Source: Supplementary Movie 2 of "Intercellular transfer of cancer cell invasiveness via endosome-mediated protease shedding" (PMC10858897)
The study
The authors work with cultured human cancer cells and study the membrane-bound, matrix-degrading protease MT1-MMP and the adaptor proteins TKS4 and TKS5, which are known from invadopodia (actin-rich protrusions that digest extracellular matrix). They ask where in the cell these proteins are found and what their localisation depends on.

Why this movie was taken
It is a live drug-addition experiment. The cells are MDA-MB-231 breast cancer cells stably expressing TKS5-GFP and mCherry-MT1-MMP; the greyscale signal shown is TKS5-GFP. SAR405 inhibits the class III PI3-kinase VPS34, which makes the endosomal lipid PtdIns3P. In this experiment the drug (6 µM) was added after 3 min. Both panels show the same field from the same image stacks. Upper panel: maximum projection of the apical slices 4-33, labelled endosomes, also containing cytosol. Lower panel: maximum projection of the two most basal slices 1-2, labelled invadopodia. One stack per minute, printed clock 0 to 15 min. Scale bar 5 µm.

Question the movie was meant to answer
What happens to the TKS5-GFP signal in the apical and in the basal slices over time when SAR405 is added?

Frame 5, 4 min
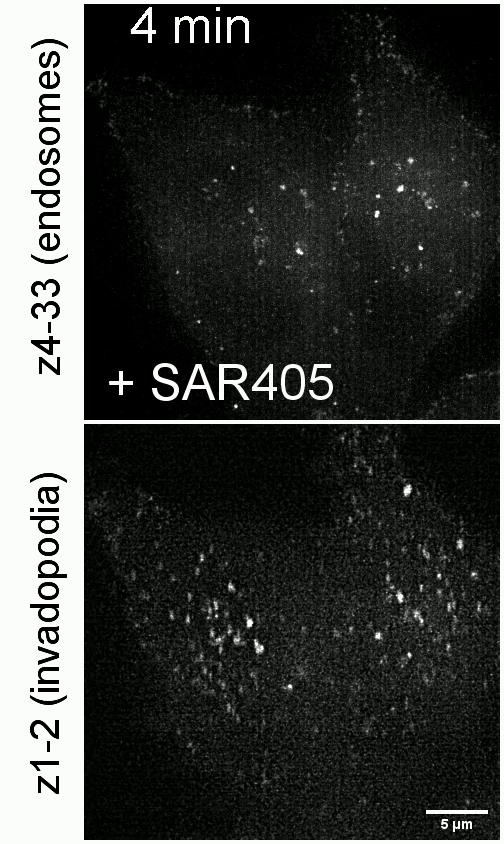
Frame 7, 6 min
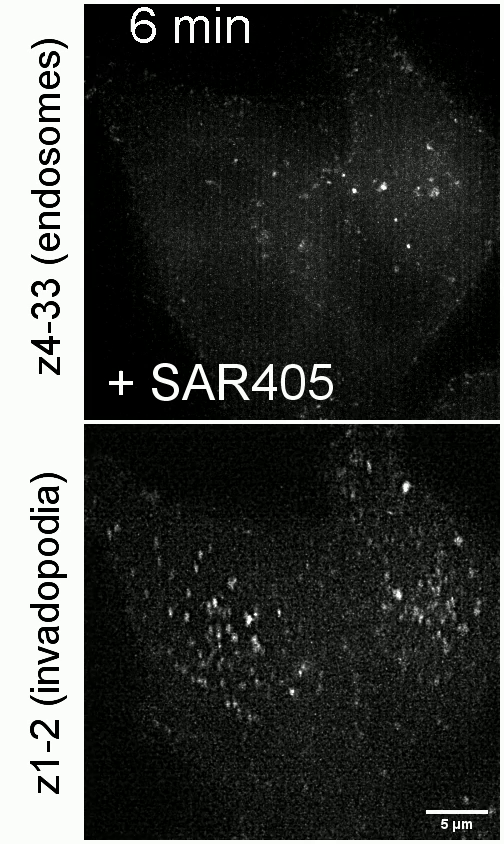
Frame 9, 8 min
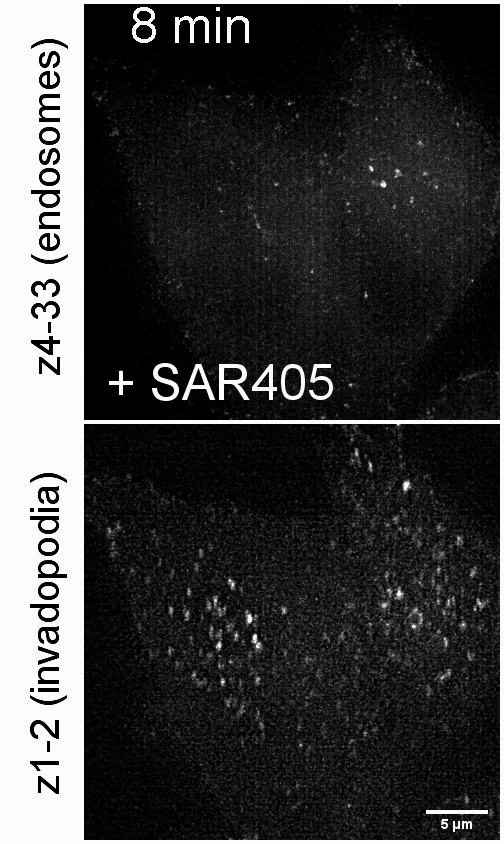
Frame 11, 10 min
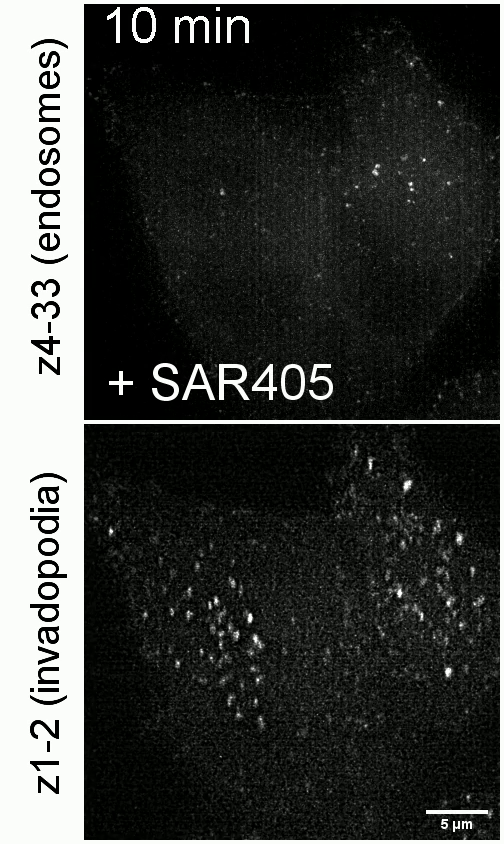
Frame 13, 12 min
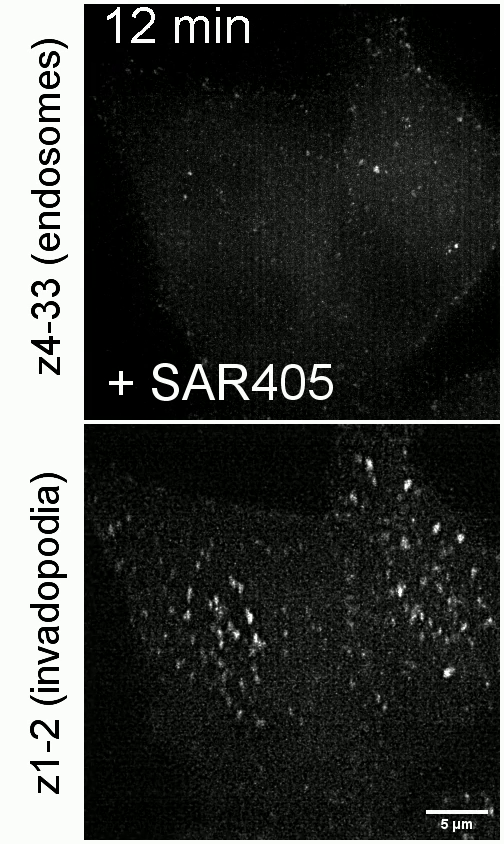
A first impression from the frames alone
Invadopodia may gain TKS5 while endosomes lose it, once bleaching is allowed for. The notes record that the haze falls by a quarter to a third and attribute this mainly to bleaching, while both basal clusters return to their pre-drug brightness at about 10 min and stay there. If all TKS5-GFP bleaches at a similar rate, constant brightness at invadopodia would mean their TKS5 content has risen. TKS5 freed from endosomes could then be captured at invadopodia, which would also help explain why the haze never rises. A focus shift toward the basal membrane, or less light exposure near the coverslip, could give the same result.

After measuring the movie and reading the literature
Invadopodia gaining TKS5 after drug: not shown
After a drug strips the scaffold protein TKS5 from endosomes, the TKS5 spots at the cells' matrix-digesting feet dip and return while the general glow fades, but in both spot clusters of this one field the spots had already brightened relative to the glow before the drug, and only one cluster ended clearly higher, so a transfer of TKS5 to the feet is not shown.

The deciding control is missing: no movie of this paper shows basal slices in DMSO, so nothing here can tie a basal change to SAR405. The data are one field, two invadopodia clusters and one drug addition.

TKS5-GFP leaves endosomes after the drug: apical spot signal falls from 50.7 to 10.5 (left) and 76 to 37 (right) between 3 and 7 min. The reader proposed that invadopodia gain it.

What is seen is partly as described. In both clusters basal spots dip at 4-8 min and return at about 10 min. Tracked sums, late over pre-drug, are 0.98 (CI 0.84-1.15) and 1.06 (0.88-1.37), while basal haze falls to 0.87 and 0.80. Haze falls about 18% in the one DMSO cell too, so bleaching is a fair account.

Is there a gain relative to haze? In one of two clusters. With a balanced spot choice the late ratio is 1.07 (0.94-1.24) left and 1.38 (1.12-1.75) right. But in both clusters the ratio had already risen from 0 to 3 min, before drug, by 1.22 (1.03-1.44) and 1.39 (1.20-1.68). A change that large without drug means the later one cannot be credited to it. The answer also depends on which spots are chosen: 0.90 and 1.08 from pre-drug frames, 1.20 and 1.55 from late frames. This fits spots that come and go; 10 of 43 and 20 of 55 were new within two minutes before drug.

Timing also speaks against capture. TKS5 at invadopodia exchanges with a half-time near 6 s in melanoma cells (PMC10006204). If so here, gain should accompany endosomal loss; instead the spots are then at their lowest.

Several results go against my reading. The right cluster stays above even its last pre-drug frame (1.29, CI 1.05-1.61), and late-chosen spots put the left CI above 1. A focus shift would explain the dip, but spot width is stable and the y jump comes one frame after the dip begins. Clipped black levels may exaggerate the haze loss, but not enough to remove the right-cell excess.

The cause of the dip and of the right-cell rise is therefore untested. Turnover plus a disturbance is the likeliest account (inference, 0.65).

The source says invadopodial TKS5 is unaffected, showing stills in Supplementary Fig. 4d without a basal plot. At this precision the movie agrees. Six searches showed no report of transfer from endosomes to invadopodia; endosomal loss of PX-domain probes after VPS34 inhibition is known (PMC8946653).

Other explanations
1. TKS5 freed from endosomes is captured at invadopodia, about 0.12. For: right cluster above (1 of 2); TKS5-GFP exchanges at invadopodia with half-time 5.77 s in melanoma cells, so constant brightness in a bleaching pool would mean higher occupancy; haze does not rise. Against: left CI spans 1 in the balanced choice; rise of like size before drug in 2 of 2; basal trough at 4-8 min while apical endosomal signal falls from 50.7 to 10.5 (left) and 76 to 37 (right), where fast exchange predicts prompt gain; fewer than half of the spots rise in raw signal (17 of 43, 16 of 38).
2. Focus change at and after drug addition. For: both clusters dip together; image jumps nearby. Against: the width, jump timing and leakage results above; left basal haze falls less than apical. Slice 3 is in neither panel, so not decided.
3. Display black level or less bleaching near the coverslip inflates the ratio. For: pixels outside the cell are clipped to zero (about 80% apical, 20-25% basal); adding back an assumed offset of 5-20 grey levels gives haze 0.89-0.93 left and 0.83-0.88 right. Against: it explains neither dip nor return, and leaves much of the right-cell excess.
4. SAR405 or liquid addition briefly lowers invadopodial TKS5. Fits the dip in 2 of 2; no basal DMSO control separates them.

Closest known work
Nearest: PMC10858897 (source, opened): same movie, states invadopodial TKS5 unaffected by SAR405; no gain claimed.
PMC10006204 (opened): Tks5-GFP FRAP at invadopodia, t1/2 5.77 s; melanoma cells, no VPS34 inhibitor.
PMC8946653 (opened, passages): VPS34-IN1 or SAR405 disperses PI3P-binding PX and FYVE probes to the cytosol; not TKS5, no invadopodia.
PMC7480108 (opened, passages): PI(3,4)P2 proposed to recruit TKS5 to invadopodia; no release from endosomes in the passages read.
PMC5678281 (opened, passages): PI(3,4)P2 accumulation goes with more invadopodia; no TKS5 redistribution in the passages read.
PMC13399123 (opened, passages): HS1BP3 mutant raises TKS5 inside multivesicular endosomes; no acute release.
Six searches showed no paper on TKS5 moving from endosomes to invadopodia. Left as new: only an unexplained relative rise in 1 of 2 clusters, not an established finding.

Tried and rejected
"Artefact" as the verdict: dropped, because a focus cause is not proven. Focus by spot width (flat) and by a sharpness index (0.86 to 0.75 left, 1.04 to 0.75 right, frame 1 to 16): they disagree, not decisive. Leakage of basal spots into the apical panel: no clear step. Movie 1 green-only puncta as stand-in invadopodia: not valid identification; frame 5 left out because of the printed label. A first combined script gave no output and was rerun as checks. Mass balance between panels was not attempted, since their black levels differ.

